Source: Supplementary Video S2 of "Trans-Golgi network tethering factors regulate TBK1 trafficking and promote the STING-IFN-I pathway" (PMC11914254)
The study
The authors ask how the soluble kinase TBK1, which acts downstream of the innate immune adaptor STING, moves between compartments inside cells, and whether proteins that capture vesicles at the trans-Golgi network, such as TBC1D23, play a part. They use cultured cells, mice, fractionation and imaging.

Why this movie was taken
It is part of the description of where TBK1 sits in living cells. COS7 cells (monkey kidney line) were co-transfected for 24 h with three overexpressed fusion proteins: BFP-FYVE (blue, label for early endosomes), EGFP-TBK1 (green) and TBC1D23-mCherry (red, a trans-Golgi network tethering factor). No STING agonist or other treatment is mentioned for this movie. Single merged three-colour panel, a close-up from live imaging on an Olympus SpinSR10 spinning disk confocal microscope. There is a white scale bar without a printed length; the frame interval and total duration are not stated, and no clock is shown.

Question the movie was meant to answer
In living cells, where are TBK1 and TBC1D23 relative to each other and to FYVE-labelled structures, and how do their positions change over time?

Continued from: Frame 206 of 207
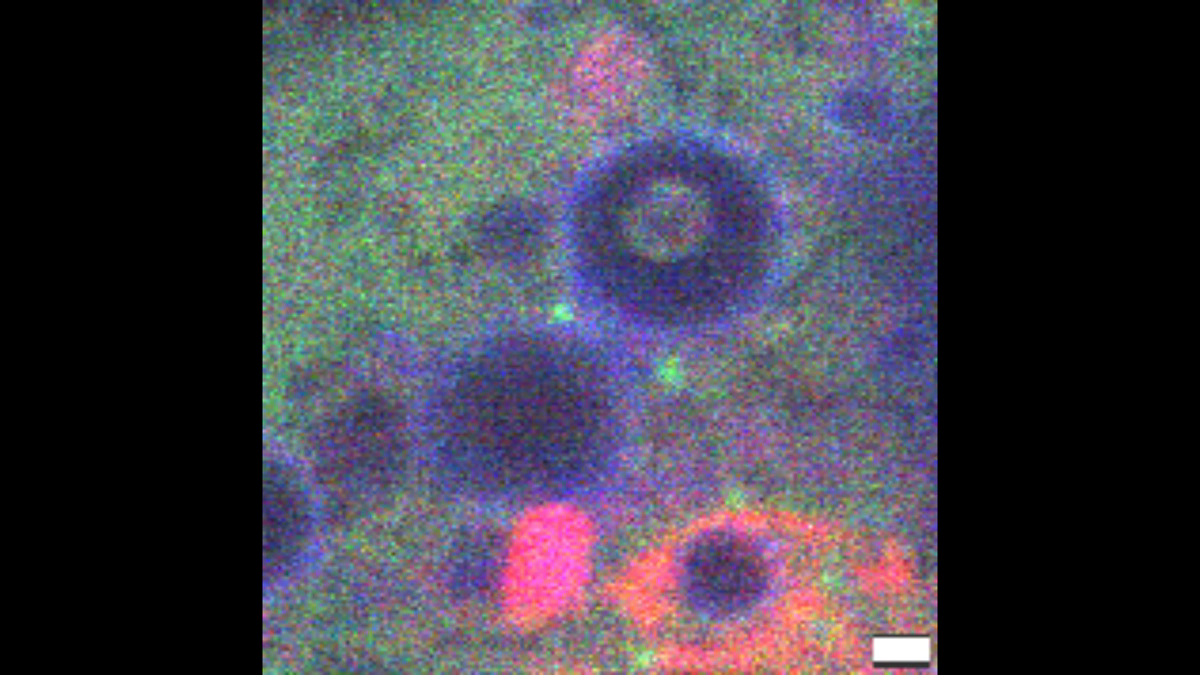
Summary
TBK1 is a soluble kinase, so its bright puncta need vesicles, scaffolds or self-clustering to form. FYVE marks PI3P-rich endosomes, and TBC1D23 is known to capture endosome-derived vesicles at the trans-Golgi (PMC7274447). No clock is shown, so times are frame numbers; the 207 frames hold 83 distinct images.

Most TBK1 stayed cytosolic. From frame 1 to about 115, two linked puncta pivoted and slid between or beneath two swollen endosomes without sustained directed transport. One compact punctum then remained near the upper endosome, closest to its rim around frames 140–156, fading and brightening but weaker overall to 206. A fainter punctum stood on that endosome's other side around frames 111–139 and again from about 174 to 206. Focus changes could explain much of this.

Other TBK1 was mobile. A punctum shuttled between a compact TBC1D23 body and a TBC1D23 patch; between frames 84 and 101 it ran into the patch and faded there. The patch wraps a small FYVE-rimmed endosome. The compact, FYVE-positive body swung toward upright around frames 84–94 and stayed close to the lower endosome. A weaker TBC1D23 structure moved to the upper endosome's shoulder by frame 156 and stayed nearby. No fusion was seen.

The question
The movie answers this partly. TBK1 puncta linger beside FYVE-positive endosomes (frames 1, 49, 101, 156 and 206), and others border or dot the TBC1D23 patch (clearest in 1, 74, 101 and 206). In the companion movie without the TBC1D23 construct, many TBK1 puncta also sit against FYVE endosomes, so that proximity does not need extra TBC1D23. TBK1 is slightly stronger over the patch than around it but not over the compact body, which has more TBC1D23; this favours real local TBK1 over bleed-through, although within the patch the two do not peak together. TBC1D23 and FYVE are also close: the patch lies just outside an endosome's rim. Positions change by local drift and rotation at the large endosomes, and by longer runs between the TBC1D23 compartments. The run of frames 84–101 fits delivery to the patch, but its start is beside the compact body, not visibly an endosome, and one long step leaves its identity slightly uncertain. The movie shows neither endosome-to-TBC1D23 transfer nor a TBC1D23 requirement. Overexpression and a single plane limit it further.

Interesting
1. TBK1 has a tethered and a travelling form. The paired puncta (frames 1 to about 115) could be tethered vesicles or TBK1 clusters on autophagy adaptors; in other work TBK1 gathers at p62 aggregates (PMC8257712). The travelling punctum may be a vesicle on a microtubule. The difference in movement is fairly sure, their identities unknown. Endogenously tagged TBK1 with optineurin, p62 and membrane markers, nocodazole, and correlative electron microscopy would distinguish these.

2. The upper endosome contains a mobile, deformable body, ring-like at frames 101, 156 and 206, with TBC1D23 signal close to the cytosolic level and TBK1 somewhat below it. It may be a large intraluminal vesicle enclosing cytoplasm, through inward budding or microautophagy. I am moderately confident that it is enclosed. Volume imaging, electron tomography and ESCRT or PIKfyve perturbation would test this.

3. TBC1D23 takes different forms: a FYVE-positive compact body without extra TBK1, a TBK1-bordered patch around a FYVE-rimmed endosome, and a mobile structure with some FYVE. The body may be a hybrid endosome–Golgi compartment or an overexpression aggregate. The difference is fairly clear, its meaning uncertain. Single-label bleed-through controls, golgin and endosomal markers, photobleaching recovery and endogenous tagging would help.

